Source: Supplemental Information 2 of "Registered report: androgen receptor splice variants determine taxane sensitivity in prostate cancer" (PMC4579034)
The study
The report sets out a plan to replicate a mouse xenograft experiment from a 2014 Cancer Research paper. That earlier work compared androgen receptor (AR) splice variants ARv567 and ARv7, their association with microtubules, their nuclear accumulation in cells treated with microtubule drugs, and tumour response to docetaxel, a microtubule-stabilising drug.

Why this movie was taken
The report does not describe it. It appears to be a supplementary time-lapse carried over from the original study. It is a single-panel fluorescence movie of cultured cells, 13 frames, with one green channel on a dark background. The green signal is probably a fluorescently tagged protein, possibly a form of AR, but the tagged protein, cell line, any drug or hormone treatment, and the frame interval are not stated. No clock is printed. Scale bar 10 µm.

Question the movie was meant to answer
Not stated; probably, where is the green-labelled protein within the cells, and does its distribution or brightness change over time?

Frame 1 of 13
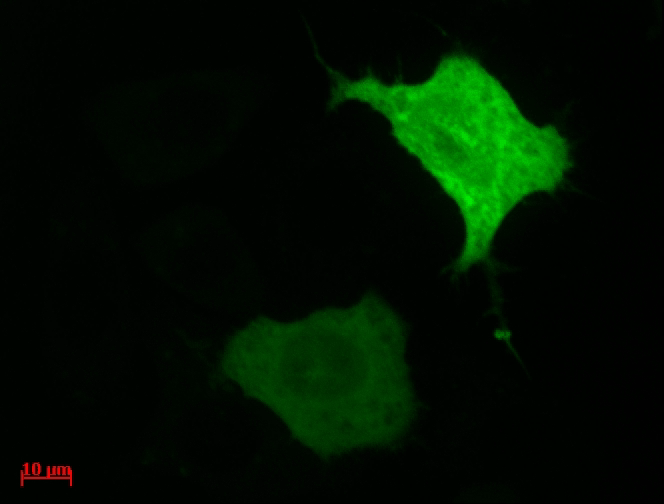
These cultured cells hold most of the tagged protein in the cytoplasm, with less in the nucleus. In the dimmer of the two well-labelled cells, an oval nucleus stands out at about four-fifths of the surrounding cytoplasmic signal. In the brighter cell the nuclear boundary is harder to make out, but the central region is no brighter than the surrounding cytoplasm. Neighbouring cells are barely detectable, with dark nuclei; they may express very little of the protein or show only autofluorescence.

If the protein is a form of AR, this resembles the resting state known for full-length receptor: without androgen, chaperones including Hsp90 keep it largely cytoplasmic. Hormone binding exposes its nuclear localisation signal, and importins carry it through nuclear pores; other work finds that it also uses microtubules as tracks, a step taxanes impair (PMC9398446). Splice variants lacking the ligand-binding domain can enter without hormone, AR-V7 fastest (PMC9398446), so a variant would fit this frame only if it had been made too recently to have been imported, or if its import were blocked.

The brighter cell's cytoplasm is mottled, with small dark spots that are probably vesicles or organelles excluding the protein; no clear microtubule array is resolved. Both cells are spread, and the brighter one has tapering arms ending in thin filopodia or retraction fibres, with another fine fibre leaving its rounded shoulder. The test is whether the protein now moves into the nucleus.

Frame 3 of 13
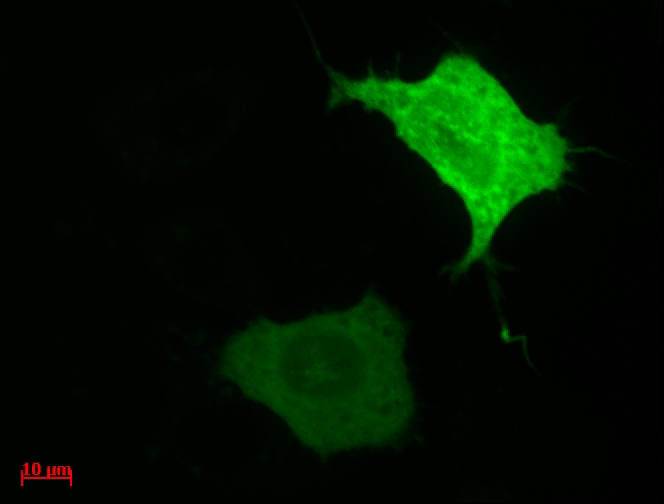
The tagged protein has not moved into the nucleus; both well-labelled cells still hold most of it in the cytoplasm. The dimmer cell's nucleus remains a darker oval, and the brighter cell's nucleus can now be traced as a region dimmer than the cytoplasm around it. Bright streaks cross that nucleus, possibly cytoplasm lying in folds of the nuclear envelope or just above or below it. The sharper contrast could reflect a small focus shift, so it is not good evidence of nuclear export. If this is AR, retention in the cytoplasm still fits unliganded receptor or blocked import, but without the interval or treatment the two cannot be separated.

The brighter cell is already drawing in its margin. Its lower arm narrows by about a quarter, from roughly 5.6 to 4.2 µm, mostly because the long flank leading into it moves inward by more than 1 µm; actomyosin tension is a likely cause, but it is not labelled. The dimmer cell's bowed upper edge flattens by about half a micrometre. The brighter cell also extends a thin process roughly 10 µm from its broad side, probably an actin-based filopodium, while the coiled fibre beyond its lower arm partly unfolds into a kinked strand. The cells are alive and remodelling their attachments.

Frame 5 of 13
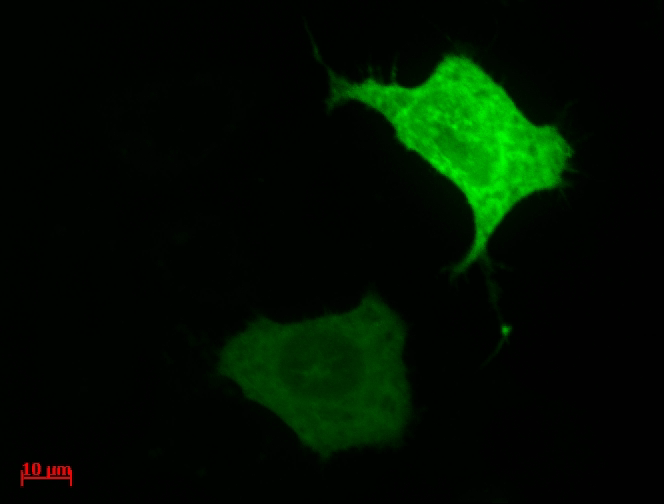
The tagged protein stays mainly cytoplasmic in both cells, with no net nuclear import visible. The dimmer cell's nucleus is still a darker oval with a faint star-shaped signal at its centre, so whatever retains the protein outside is holding steady.

The brighter cell keeps retracting along its lower side. Its lower arm thins from about 4.2 to 3.2 µm and the flank above it moves in by another micrometre, consistent with continued retraction under tension; the dimmer cell's upper edge also keeps flattening. The thin filopodium on the broad side faded first and is now gone, leaving only short spikes, so it was a transient probe rather than a lasting extension. It could also have lifted out of focus. The strand beyond the lower arm curled up, then straightened again on the other side of its bright knot, which barely moved. Its tip is therefore probably free and its knot probably anchored; the earlier unfolding now looks like one phase of this reversible motion. In other cells, twisting of the actin core makes filopodia rotate and coil (PMC8960877), though passive drift could also swing a loose fibre.

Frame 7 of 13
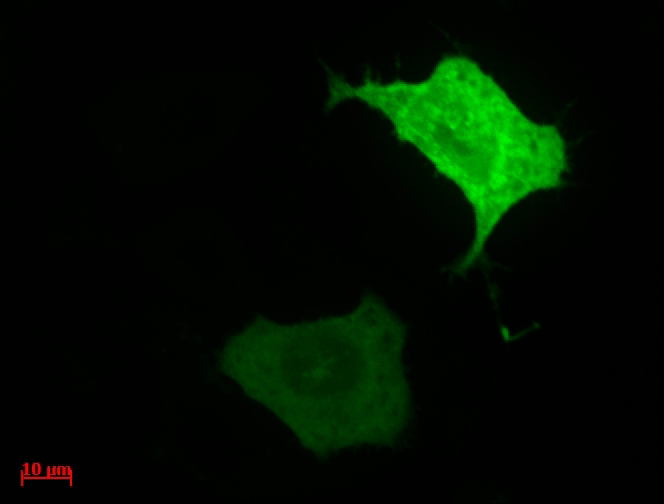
The tagged protein still has not accumulated in either nucleus, so the barrier or retention mechanism continues to hold. The bright patches over the brighter cell's nucleus shift shape while the surrounding nucleus stays dim. That fits moving cytoplasm in or over nuclear folds better than general import. The dimmer cell keeps its star-shaped central signal, so that is a persistent structure, perhaps also a fold. Overall signal steps down at the hazy frame between these views, so a focus or acquisition change, rather than loss of protein, could explain the drop.

The brighter cell loses its long fibre beyond the upper arm. The fibre shortens from about 12 to 5 µm, passing through a stub with a bright bead at its end; this fits a fibre that let go and recoiled, because the equally fine shoulder fibre remains visible. Beyond the lower arm, the free segment swings to the opposite side of the nearly stationary knot and reaches out about 7 µm, supporting the idea of an anchored pivot. Actin twisting or fluid drag could drive this.

The margin goes on retracting: the lower arm thins to about 2.4 µm, and the long flank moves in by about 1 µm below a corner that stays put, probably a point of adhesion.

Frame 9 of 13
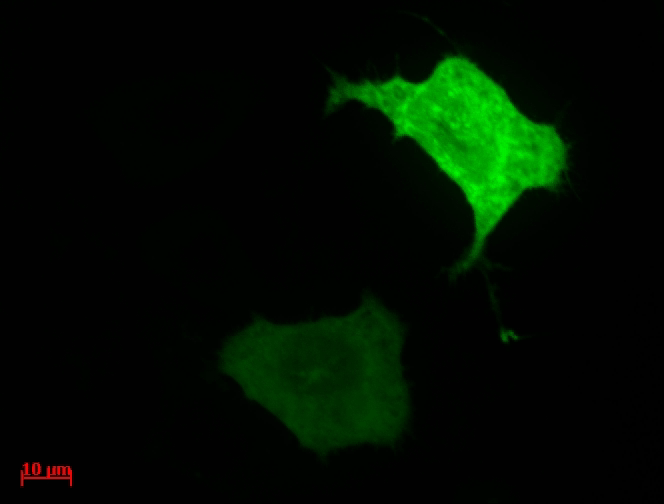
Both cells still keep the tagged protein mainly in the cytoplasm. The dark part of the brighter cell's nucleus looks clearer and then fainter again, a fluctuation too small and reversible to count as import; the dimmer cell's nucleus stays dark around its star-shaped signal.

The brighter cell is instead reshaping its edge. A small pointed corner now projects from the long flank, because the edge beside it has been drawn in by about another micrometre while the corner itself stayed put, as expected if it is attached. The shoulder filopodium now traces a curved path of roughly 15 µm. A fibre of similar reach was faintly visible there at the start, so a change in focus or angle is at least as likely as growth by actin assembly. Below the lower arm, the free segment shortens first, then crumples beside the stationary knot, leaving only a faint thread outward. This again fits a flexible fibre pivoting on an anchor, with buckling or twisting the likely cause.

The opposite arm broadens by about 1 µm, so retraction is not uniform. The lower arm holds its width, and the dimmer cell's edge also stays where it was.

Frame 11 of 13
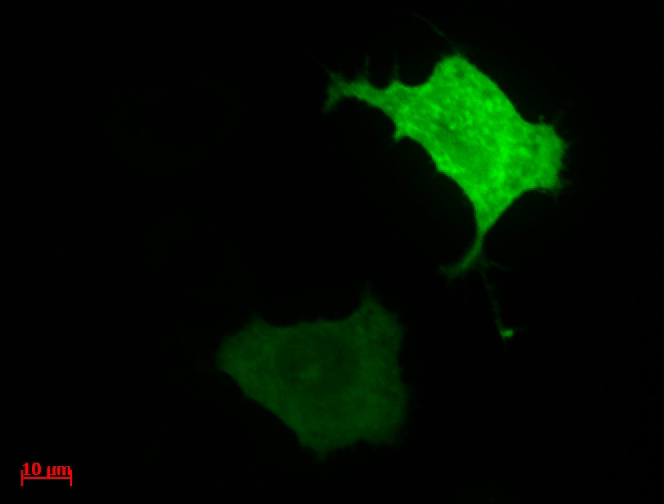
The tagged protein remains mainly cytoplasmic in both cells; the dimmer cell's nucleus stays at about three-quarters of the cytoplasmic level. Its central nuclear signal condenses from a star into a small patch, probably a fold seen at a slightly different level.

The brighter cell's retraction shifts to its upper arm. The arm's upper edge caves in by about 1 µm between two spikes that hold, and the arm slims again, so its earlier broadening was temporary. The long flank and its corner now hardly move. The lower arm's neck narrows from about 2.6 to 1.8 µm while its foot broadens outward by 1–2 µm. Concave arcs of this kind form where actomyosin tension pulls the cortex between adhesions (PMC8391736), so the spikes, corner and foot are probably attached; neither adhesions nor myosin are labelled here. The dimmer cell's upper edge resumes its inward movement.

Fine spikes lengthen along the upper arm, probably by actin assembly or as fibres left behind by the retreating edge. The shoulder filopodium persists. The free segment straightens outward, then collapses back to its knot, again showing reversible motion.

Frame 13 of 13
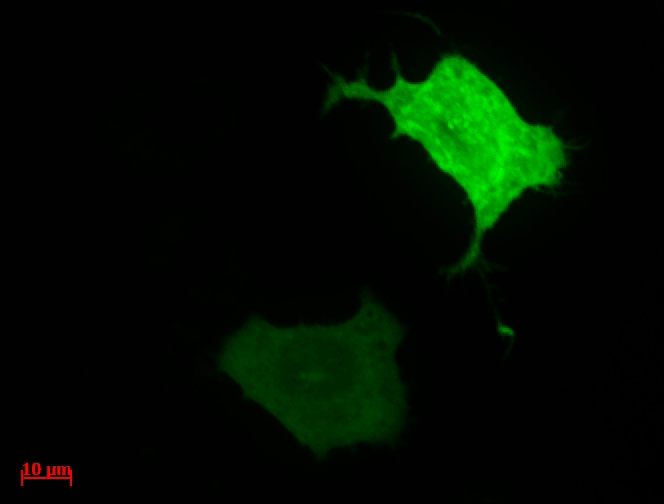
Both cells end the movie with the tagged protein still mainly cytoplasmic. The dimmer cell's nucleus stands at about four-fifths of its cytoplasm, the same as in frame 1, so no net import is detectable. If this is AR, that suits unliganded full-length receptor, whose low nuclear share stayed steady without hormone in PC3 cells (PMC9398446), or impaired delivery; it cannot show a taxane effect without knowing the treatment, interval and control. The dimmer cell's central nuclear signal is now a short bar, and small protein-excluding spots, probably vesicles, are clearer near its upper corner, perhaps through a slight focus change.

The brighter cell keeps pulling its margin inward around its upper arm. The arm's neck thins to about half its width two frames ago, from roughly 3.6 to 1.6 µm, as the edges above and below it move in, while the corners between the arcs sharpen and one draws out into a tapered spike. The dimmer cell's upper edge, bowed outward at the start, is now concave and has moved in by almost 3 µm overall. Both cells therefore fit tension between anchored points. The side lobe gains fine, curved fibres up to about 5 µm long, probably filopodia. The shoulder filopodium's outer part brightens as its base fades, so it may have tilted through focus or detached. Beyond the knot, the free segment reappears as a curved tail.

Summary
The two well-labelled cells hold the tagged protein mainly in the cytoplasm from frame 1 to frame 13, while each nucleus keeps a lower level. If the protein is AR, known chaperone retention without androgen, or impaired delivery or import, could produce this; the movie cannot tell them apart.

The cells are alive and retract slowly throughout. Each loses roughly a tenth to a seventh of its projected area. In the brighter cell, the lower arm and the flank beside it draw in first (frames 1–7), the flank then hollows next to a corner that holds (frames 6–9), and the upper arm thins last (frames 10–13). The dimmer cell's upper edge goes from bowed outward to concave, moving in almost 3 µm. Actomyosin tension between adhesions probably drives this, though neither is labelled. Fine processes move faster: a flexible segment beyond the lower arm repeatedly swings, crumples and re-extends around a nearly stationary knot, a long fibre beyond the upper arm recoils around frame 6, and a shoulder filopodium present from frame 1 is clearest in frames 12–13. Without a frame interval, no rates can be given.

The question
The movie answers this partly. The tagged protein is mainly cytoplasmic and never becomes predominantly nuclear. In the dimmer cell the nucleus starts at about 0.79 of the cytoplasmic signal, dips to about 0.71–0.73 in frames 5–9, and returns to about 0.79. Focus, or cytoplasm above and below the nucleus, could explain so small and reversible a change. A large import would have been seen: in one companion movie of the same report, a cell's nucleus becomes clearly brighter than its cytoplasm within 13 frames, and in four others the signal is mainly nuclear from the start. Those movies are not identified either. The dimmer cell's signal is steady in frames 1–5, steps down at the hazy frame 6, then declines slowly, while the brighter cell's mean signal ends higher than it began. Simple photobleaching does not explain both; a focus or acquisition change plus some bleaching or protein loss might, and the brighter cell may be concentrating its protein as it shrinks. Without the protein's identity, the treatment, the interval or a control, the movie cannot test a splice-variant or taxane effect.

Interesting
1. Both cells develop deeper concave edges, starting in the first frames. This could reflect rising contractility, perhaps from light stress or a drug: in other cells microtubule loss activates RhoA through GEF-H1 (PMC7399486), and taxanes can do so too (PMC13559774). Cells in two of the companion movies also shrink, which could mean a shared cause such as handling, light or treatment. The shape change is clear, its cause uncertain. Test it with myosin inhibition, adhesion markers and lower light dose.

2. The brighter cell's fibre pivots and coils beyond a persistent bright knot. The knot could be an adhesion site or a swelling in a retraction fibre, and actin twisting (PMC8960877) or fluid drag could move the free end. The reversible motion is clear; its driver is a guess. Test it with actin and membrane labels, faster imaging and controlled flow.

3. A central signal persists inside the dimmer cell's nucleus, changing from a star to a patch to a bar. It could be cytoplasm in a nuclear-envelope fold (such invaginations are reviewed in PMC9243388), or protein at an intranuclear structure. I have moderate confidence that it is real, low confidence in its identity. Test it with lamin and DNA labels in confocal z-stacks.

